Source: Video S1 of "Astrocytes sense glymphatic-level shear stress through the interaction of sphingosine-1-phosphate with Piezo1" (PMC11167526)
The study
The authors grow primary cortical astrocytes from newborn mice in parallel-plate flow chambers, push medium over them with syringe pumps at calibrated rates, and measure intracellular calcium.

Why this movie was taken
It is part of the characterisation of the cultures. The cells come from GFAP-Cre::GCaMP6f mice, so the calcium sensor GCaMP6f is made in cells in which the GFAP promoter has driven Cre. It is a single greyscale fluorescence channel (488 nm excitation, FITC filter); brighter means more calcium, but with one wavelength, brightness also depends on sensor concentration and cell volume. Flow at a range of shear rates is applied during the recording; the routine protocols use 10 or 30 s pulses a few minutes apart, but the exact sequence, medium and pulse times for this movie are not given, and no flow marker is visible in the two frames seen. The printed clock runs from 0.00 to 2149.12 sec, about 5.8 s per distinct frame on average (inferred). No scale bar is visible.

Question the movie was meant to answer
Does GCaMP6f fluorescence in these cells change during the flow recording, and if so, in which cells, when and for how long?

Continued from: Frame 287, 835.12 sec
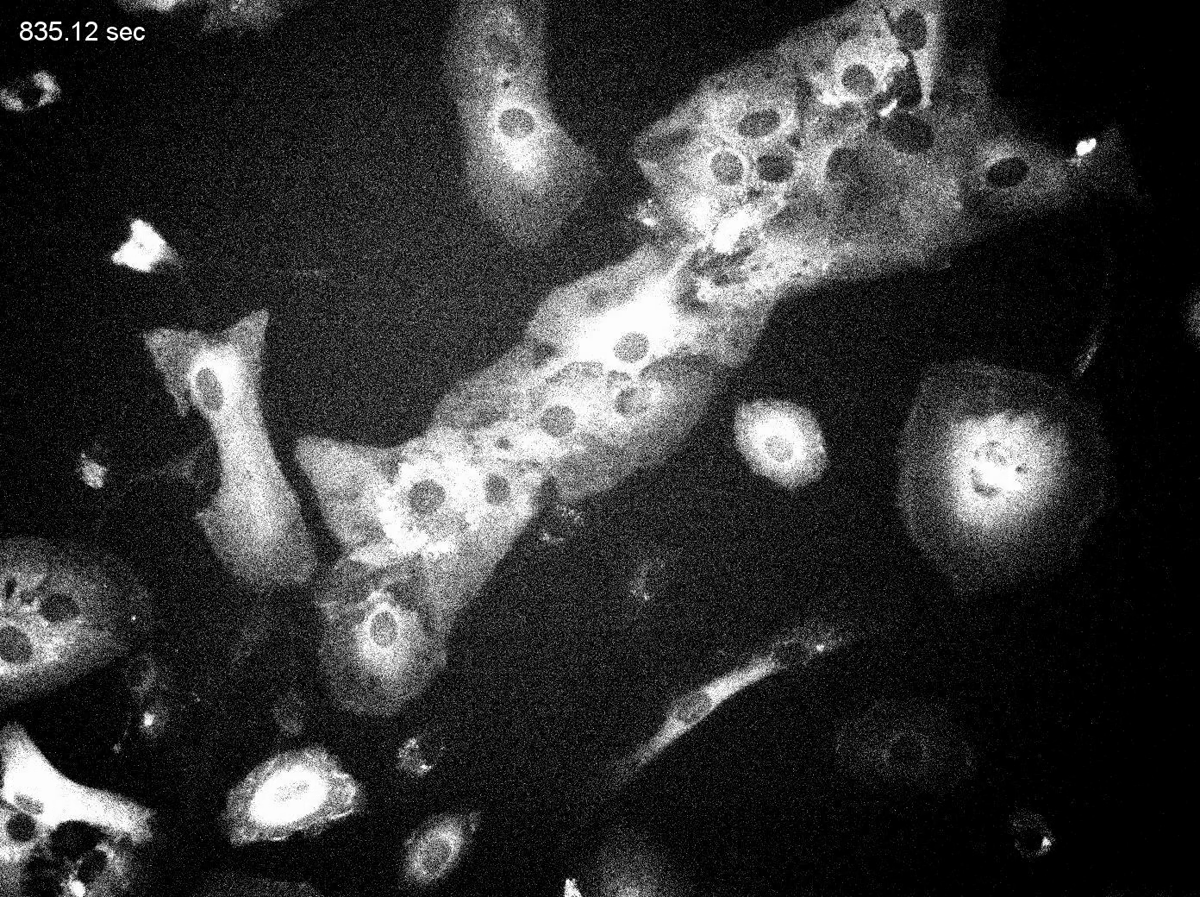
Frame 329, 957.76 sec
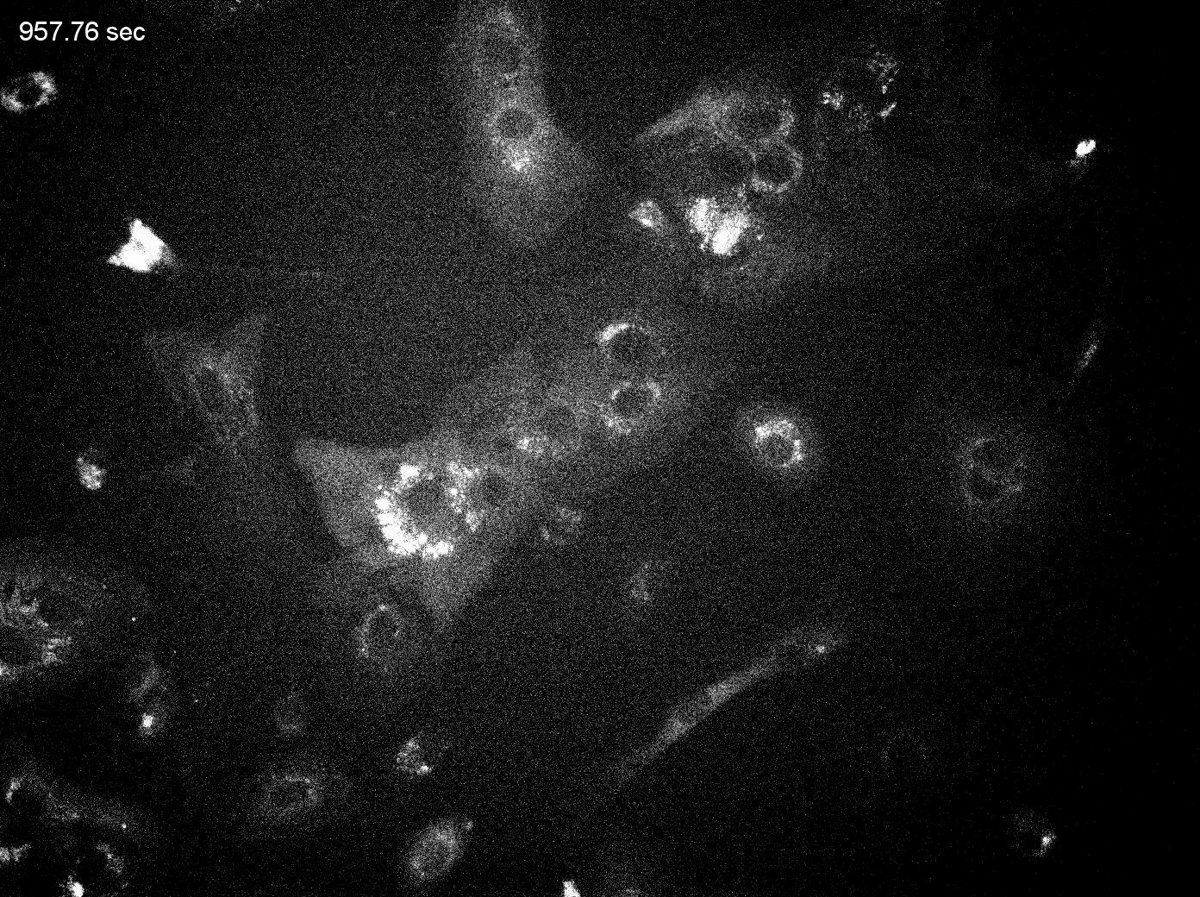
The astrocytes clear the third calcium load, and a few then fire local or single-cell events. GCaMP6f stays high in most cells at 852 s, then falls steeply by 876 s and more slowly to near baseline by about 900 s, much as after earlier rises. SERCA and plasma-membrane pumps have probably overtaken release and influx as the stimulus ended or receptors and channels inactivated. The isolated granule-ringed cell lags in recovery, staying bright at 876 s and fading over the next 40 s. Unlike before, the medium stays fairly bright, so some fresh medium may still be trickling in.

The spiky body over the polygonal cell's paired nuclei flashes at 864, 888, 917 and 946 s, with nearly the same outline as after the first rise. The polygonal cytoplasm around it barely changes, and a similar spiky cell in the lower-left group flashes near 858 s, so a separate small cell lying on the polygonal cell is the simpler reading; confined perinuclear ER release remains possible.

An oval cell near the lower edge rises at 934 and 946 s, as does, faintly, the strip beside the upper cluster's granule-packed cell at 934 s. The long curved cell is modestly raised now. The small cell below the polygonal cell peaks at 841, 864 and 882 s, then falls silent.

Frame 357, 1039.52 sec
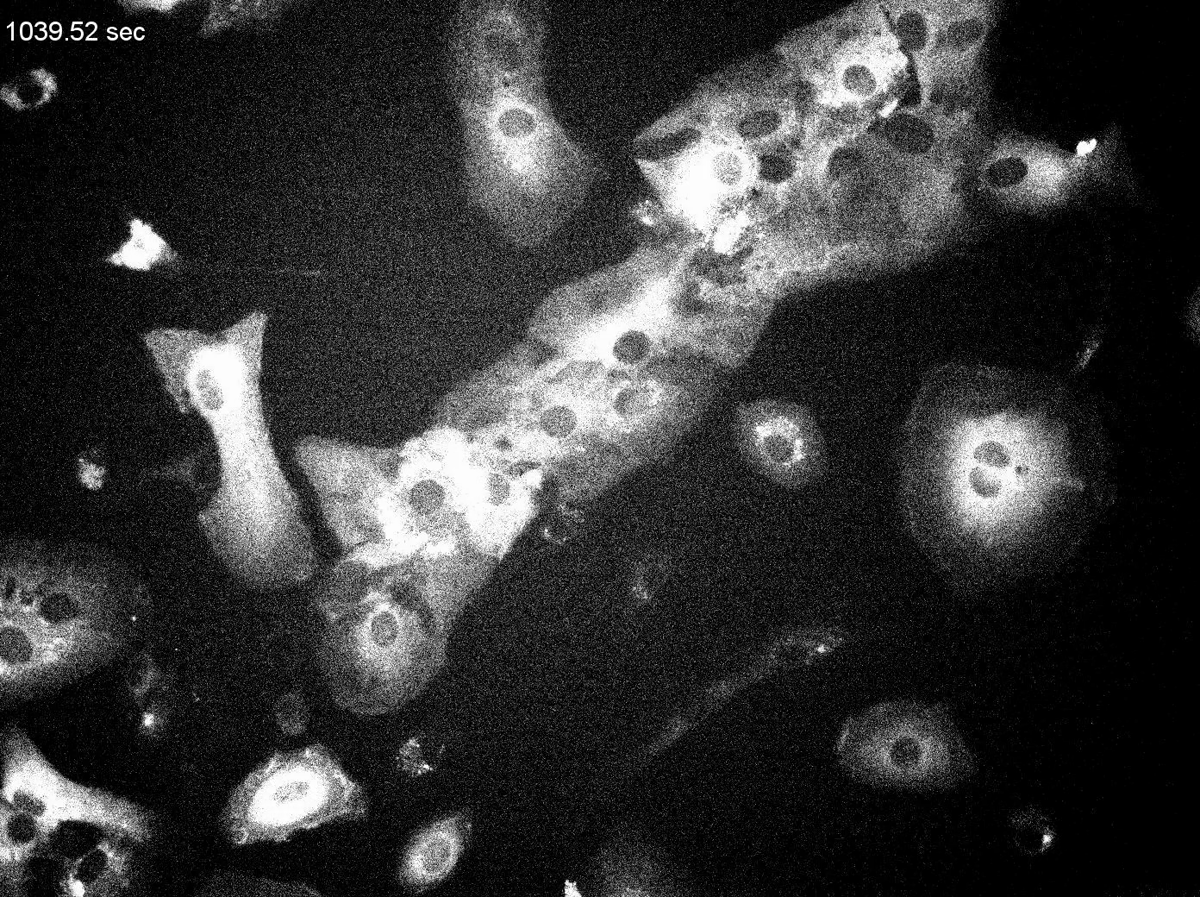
The astrocytes mount a fourth culture-wide calcium rise, again about 200 s after the last. The medium brightens and focus shifts at 1022–1028 s, as in earlier rises, supporting a flow pulse. Both changes are smaller than before, and so is the population rise, now a little over half the first, which would fit a gentler pulse, though bleaching or desensitisation could lower it too.

By 1028 s the polygonal cell, the waisted cell left of the central cluster and parts of both clusters are bright although gaps separate several of them, which argues against one wave through gap junctions. Beside the central cluster's granule-packed cell an intense patch appears first, then that cell fills by 1040 s, consistent with local release spreading by calcium-induced release, or relay. Most of the upper cluster fills in the same interval. The isolated granule-ringed cell again shows a partial rise at 1028 s that sags by 1040 s.

Beforehand, the small cell below the polygonal cell fires alone at 969–981 s, the lower flank of the granule-packed cell's neighbour flashes strongly at 993 s, and the strip in the upper cluster flashes at 998 s. The small cell joins the shared rise by 1040 s. The long curved cell fades and has not joined yet.

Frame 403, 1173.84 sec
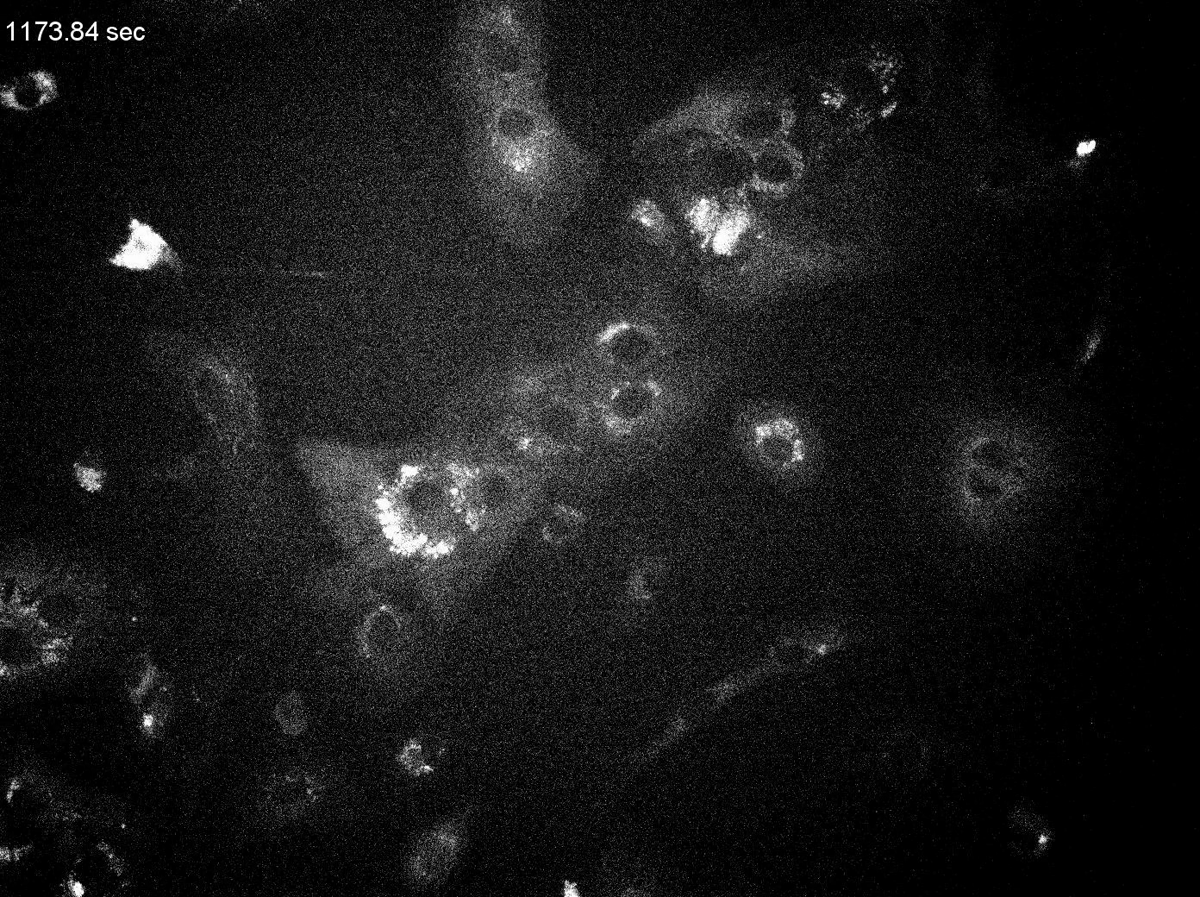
The astrocytes clear the fourth calcium load, and again each keeps its own timetable. The last responders arrive first: the long curved cell brightens along its length at 1045–1051 s and fades by 1069 s, so it was late rather than refractory, and the isolated granule-ringed cell fills fully at 1045–1051 s after its partial start. By 1063 s the waisted cell beside the central cluster and the far end of the upper cluster are already fading, while the central cluster and polygonal cell stay high; the small cell below the polygonal cell peaks then. GCaMP6f falls steeply in most cells by 1086 s and nears baseline by about 1110 s. SERCA and plasma-membrane pumps have probably overtaken release and influx. The isolated cell declines until about 1140 s; slow IP3 decay or slower pumping would explain its long tail.

The spiky body over the polygonal cell's paired nuclei flashes at 1075, 1098 and 1150 s, with a faint event at 1121 s, and a similar cell in the lower-left group flashes near 1069 s. The repeat of such a train after this rise, in an otherwise quiet culture, suggests fading IP3 driving slow oscillations, in a small separate cell or a confined perinuclear site.

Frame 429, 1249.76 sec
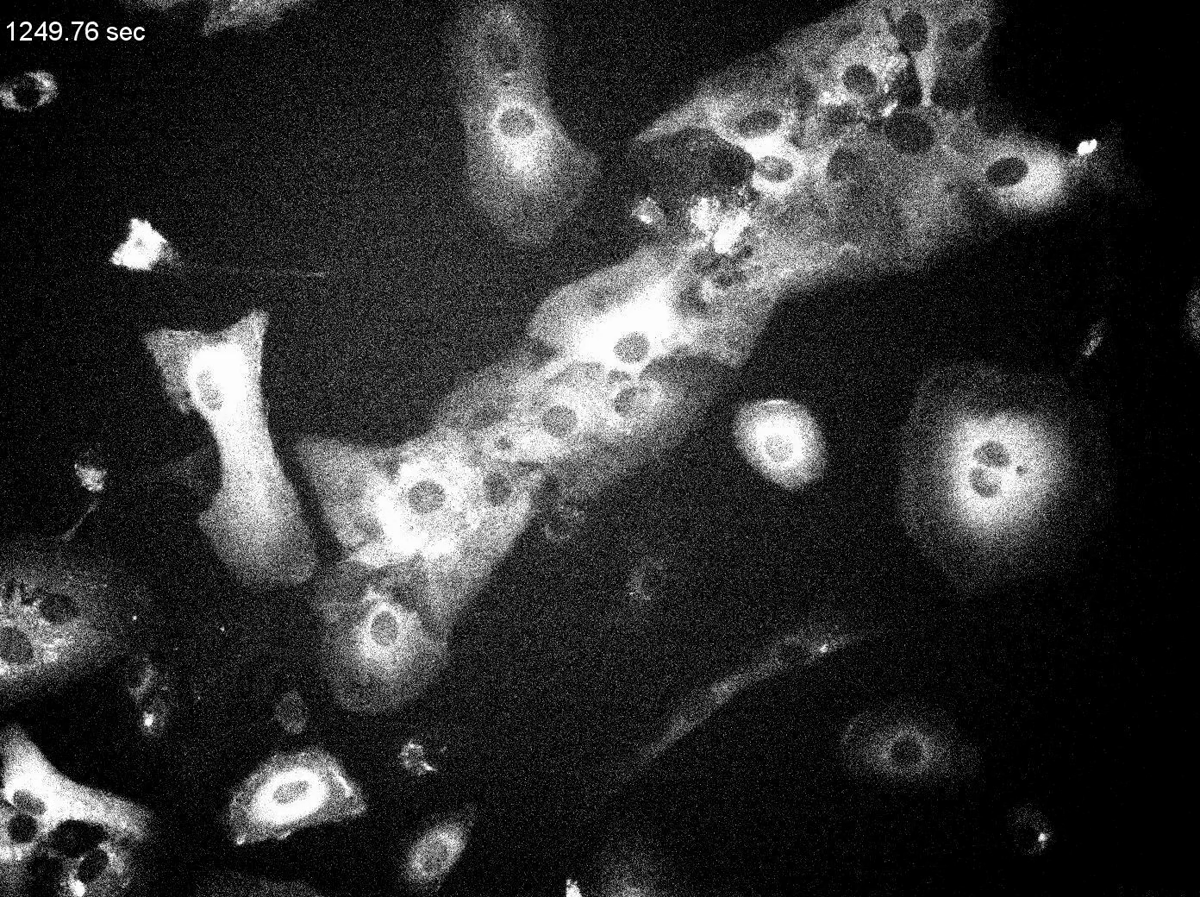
The astrocytes mount a fifth culture-wide calcium rise, a little over 200 s after the last. The medium brightens slightly at 1232 s with a small focus shift, as expected of a weak flow pulse, and in that frame one end of the waisted cell and the central cluster begin to rise. By 1238 s GCaMP6f fills the polygonal cell and separate parts of both clusters; the waisted cell, the granule-packed central cell and the last cell at the upper cluster's far side brighten most by 1250 s. The first bright patch in the upper cluster is fading by then, consistent with local relay through gap junctions or ATP, or with cell-specific delays.

The isolated granule-ringed cell follows the majority, little changed at 1238 s and full by 1250 s, which could reflect slower IP3 build-up or a higher threshold. The long curved cell has only just begun to rise. The population response is about half the first.

Beforehand, the small cell below the polygonal cell fires alone at 1185 s, a patch at the edge of the central cluster's granule-packed cell flashes at 1191 s, and the strip beside the upper cluster's granule-packed cell brightens faintly at 1226 s. The first of these cells and that patch both recur from earlier, so each seems to be a favoured release site.

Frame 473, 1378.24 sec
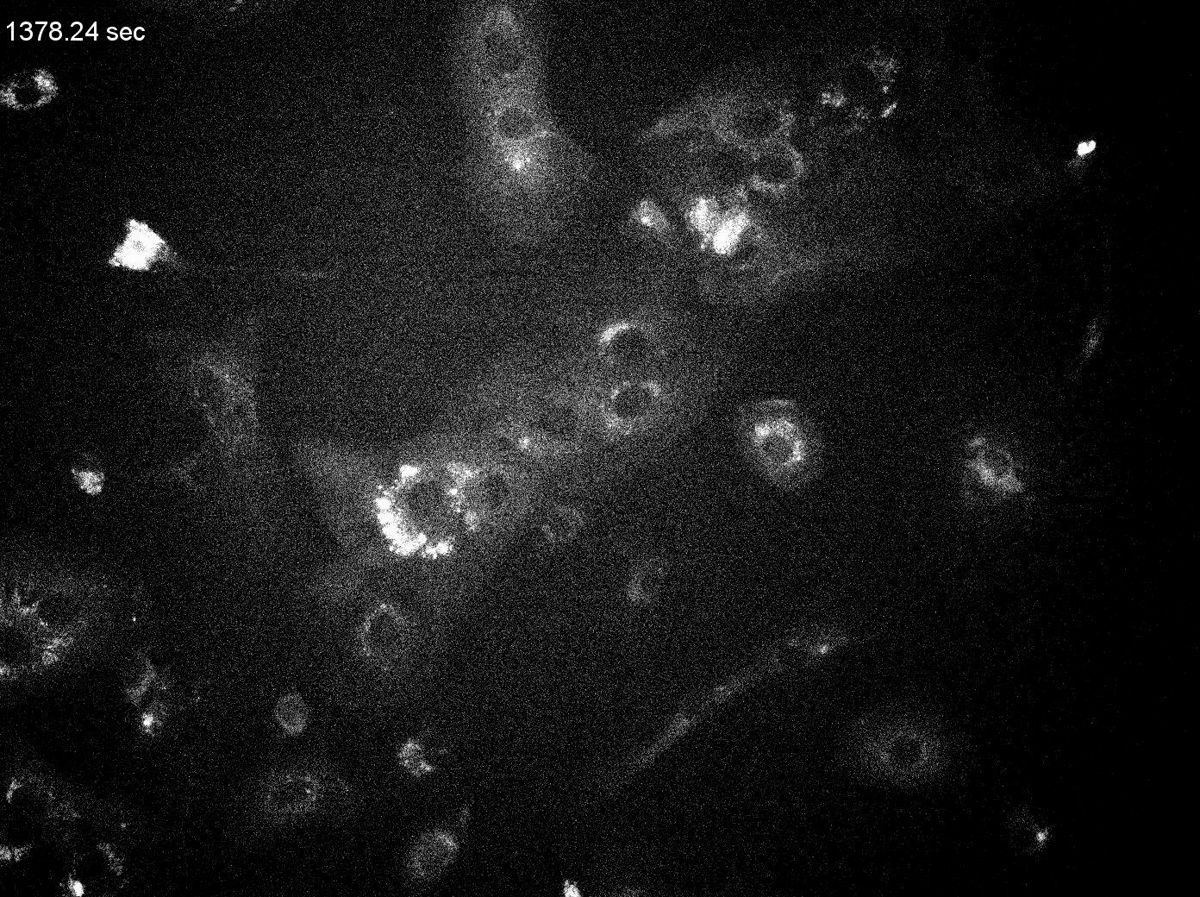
The astrocytes clear their fifth calcium load, and local events follow. The waisted cell and the far end of the upper cluster fade first, well down by 1273 s, while the central cluster and polygonal cell stay high. GCaMP6f falls steeply in those by 1296 s, then drifts toward baseline, probably as pumps overtake waning release and influx. The isolated granule-ringed cell trails, still raised at 1296 s. The long curved cell peaks late, at 1256–1267 s, and is dim by 1279 s, so it responds slowly and modestly.

The spiky body over the polygonal cell's paired nuclei flashes at 1279, 1296, 1314 and 1343 s and weakly now, at intervals widening from about 17 to 35 s. A train that slows and weakens as the shared rise decays suggests IP3 falling out of its oscillatory range. The polygonal cytoplasm just outside its sharp edge stays dark each time, which fits a separate small cell lying there, or release closely confined by pumps and buffers. A similar spiky cell in the lower-left group flashes at 1279 s.

The small cell below peaks at 1267 s and rises weakly again now, the larger culture being quiet.

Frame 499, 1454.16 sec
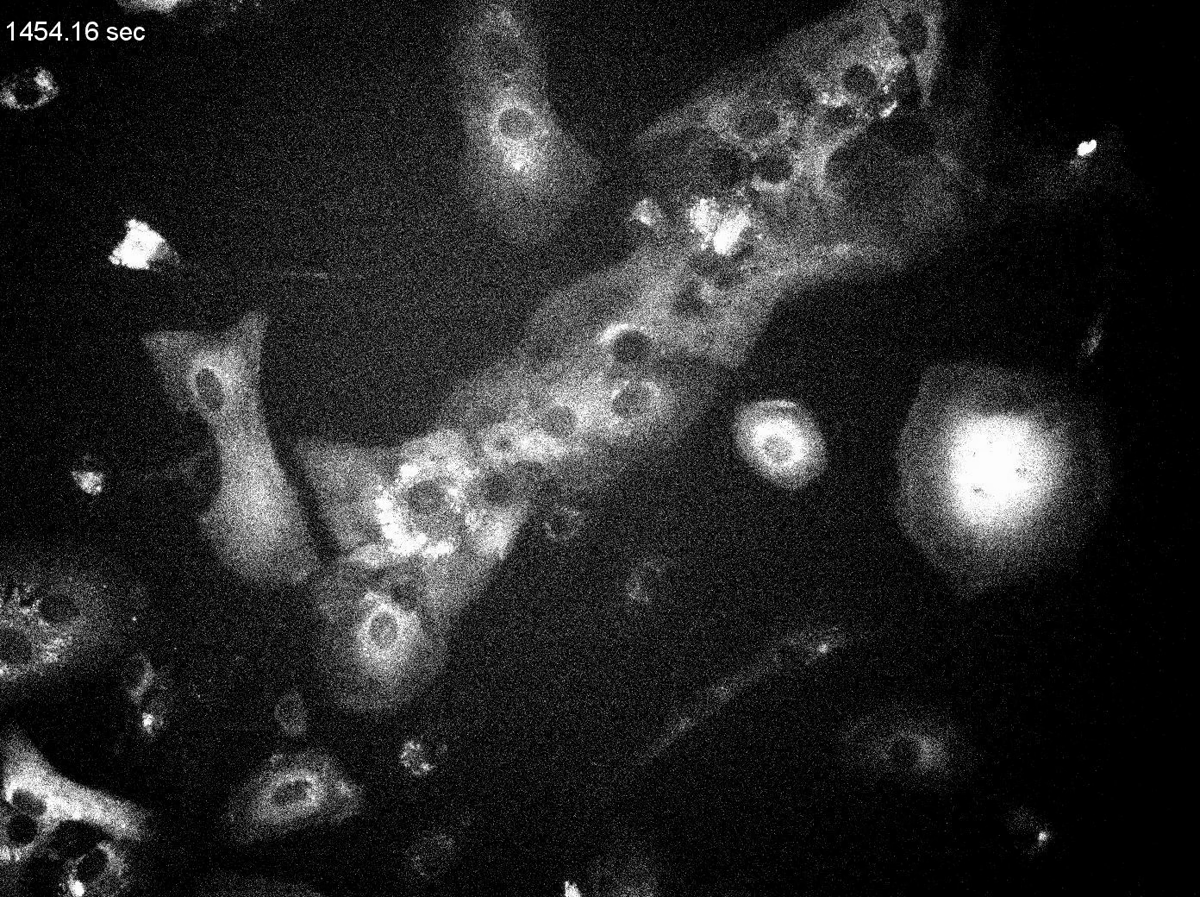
The astrocytes mount a sixth culture-wide calcium rise, a little over 200 s after the fifth. The medium brightens only slightly, from about 1442–1448 s, focus scarcely moves, and the population rise is smaller than any before, under 40% of the first. A weaker flow pulse would explain all three, though cells may also be tiring.

At 1442 s GCaMP6f has risen in the waisted cell, mainly at its two ends, and in the cell at the central cluster's lower end; both clusters and separated cells fill by 1454 s. The waisted cell now leads. The isolated granule-ringed cell is quiet at 1448 s and filling by 1454 s, together with the polygonal cell rather than after it, and the long curved cell stays faint.

The polygonal cell starts at one edge at 1448 s and is saturated through its centre 6 s later, as calcium-induced release would spread. It had fired alone at 1396–1402 s, starting on the same side and reaching its outer cytoplasm, so that side may be its trigger zone, and the solo event left no lasting refractoriness. Beforehand too, the flank of the granule-packed cell's neighbour flashes at 1384 s, and parts of the upper cluster brighten modestly from 1425 s.

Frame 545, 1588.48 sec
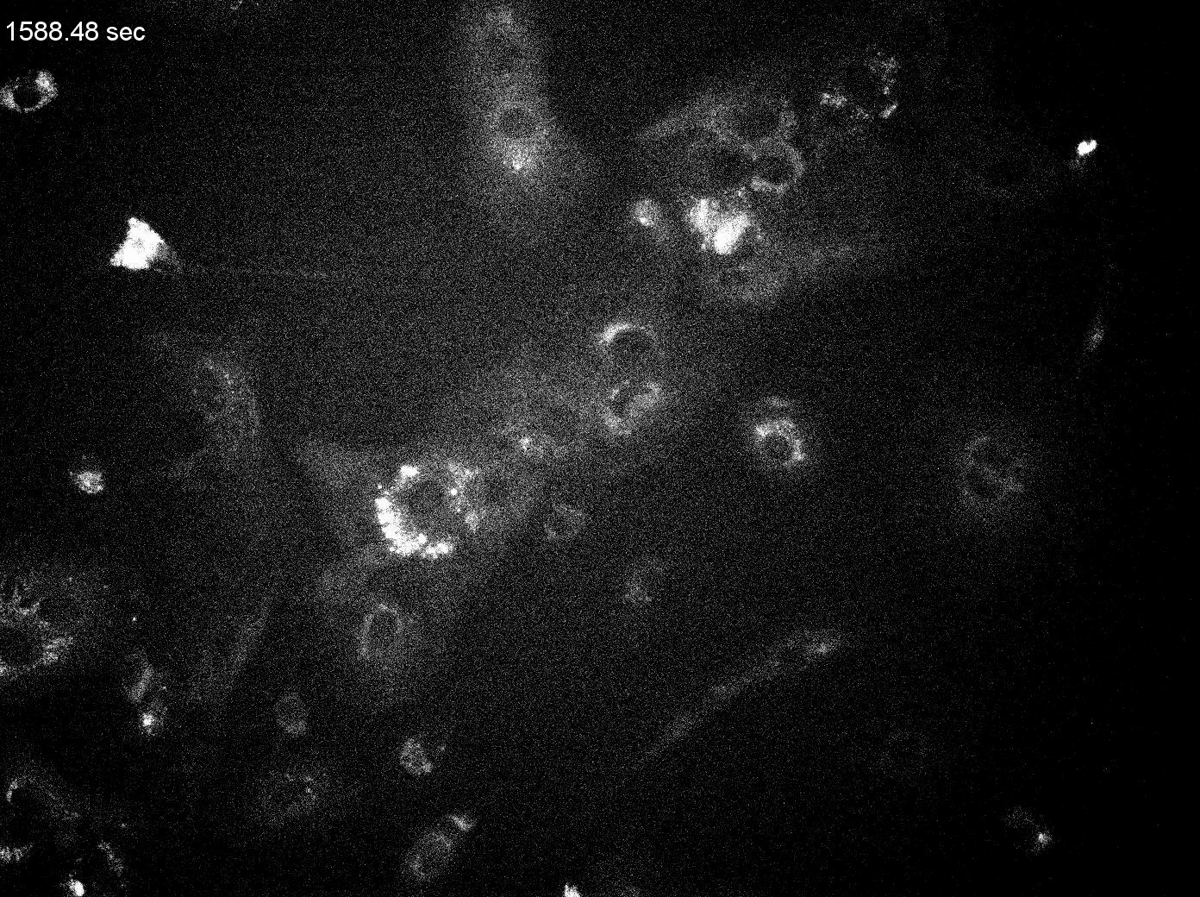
The astrocytes clear their sixth calcium load, some much faster than others. The cell bridging the two clusters is mostly cleared by 1477 s, and the polygonal cell has dropped from saturation enough to reveal its paired nuclei. The central cluster and the isolated granule-ringed cell hold longer, fading mainly between 1495 and 1541 s, and the top-edge cell declines slowly. These differences probably reflect how long IP3-driven release or influx lasts against SERCA and plasma-membrane pumping.

Two cells respond late: an oval cell at the lower edge brightens by 1477 s, and the long curved cell rises modestly by 1483 s. That cell therefore joined this rise after all, so it is slow or weakly responsive rather than fully desensitised.

The spiky body over the polygonal cell's nuclei flashes at 1489 s and strongly at 1530 s, so its aftermath train recurs but is short. A weaker rise may leave less IP3 to sustain it, if that is what drives it. In the quiet that follows, the angular cell near the lower-left group fires alone at 1565 s and recovers by now, probably spontaneously.

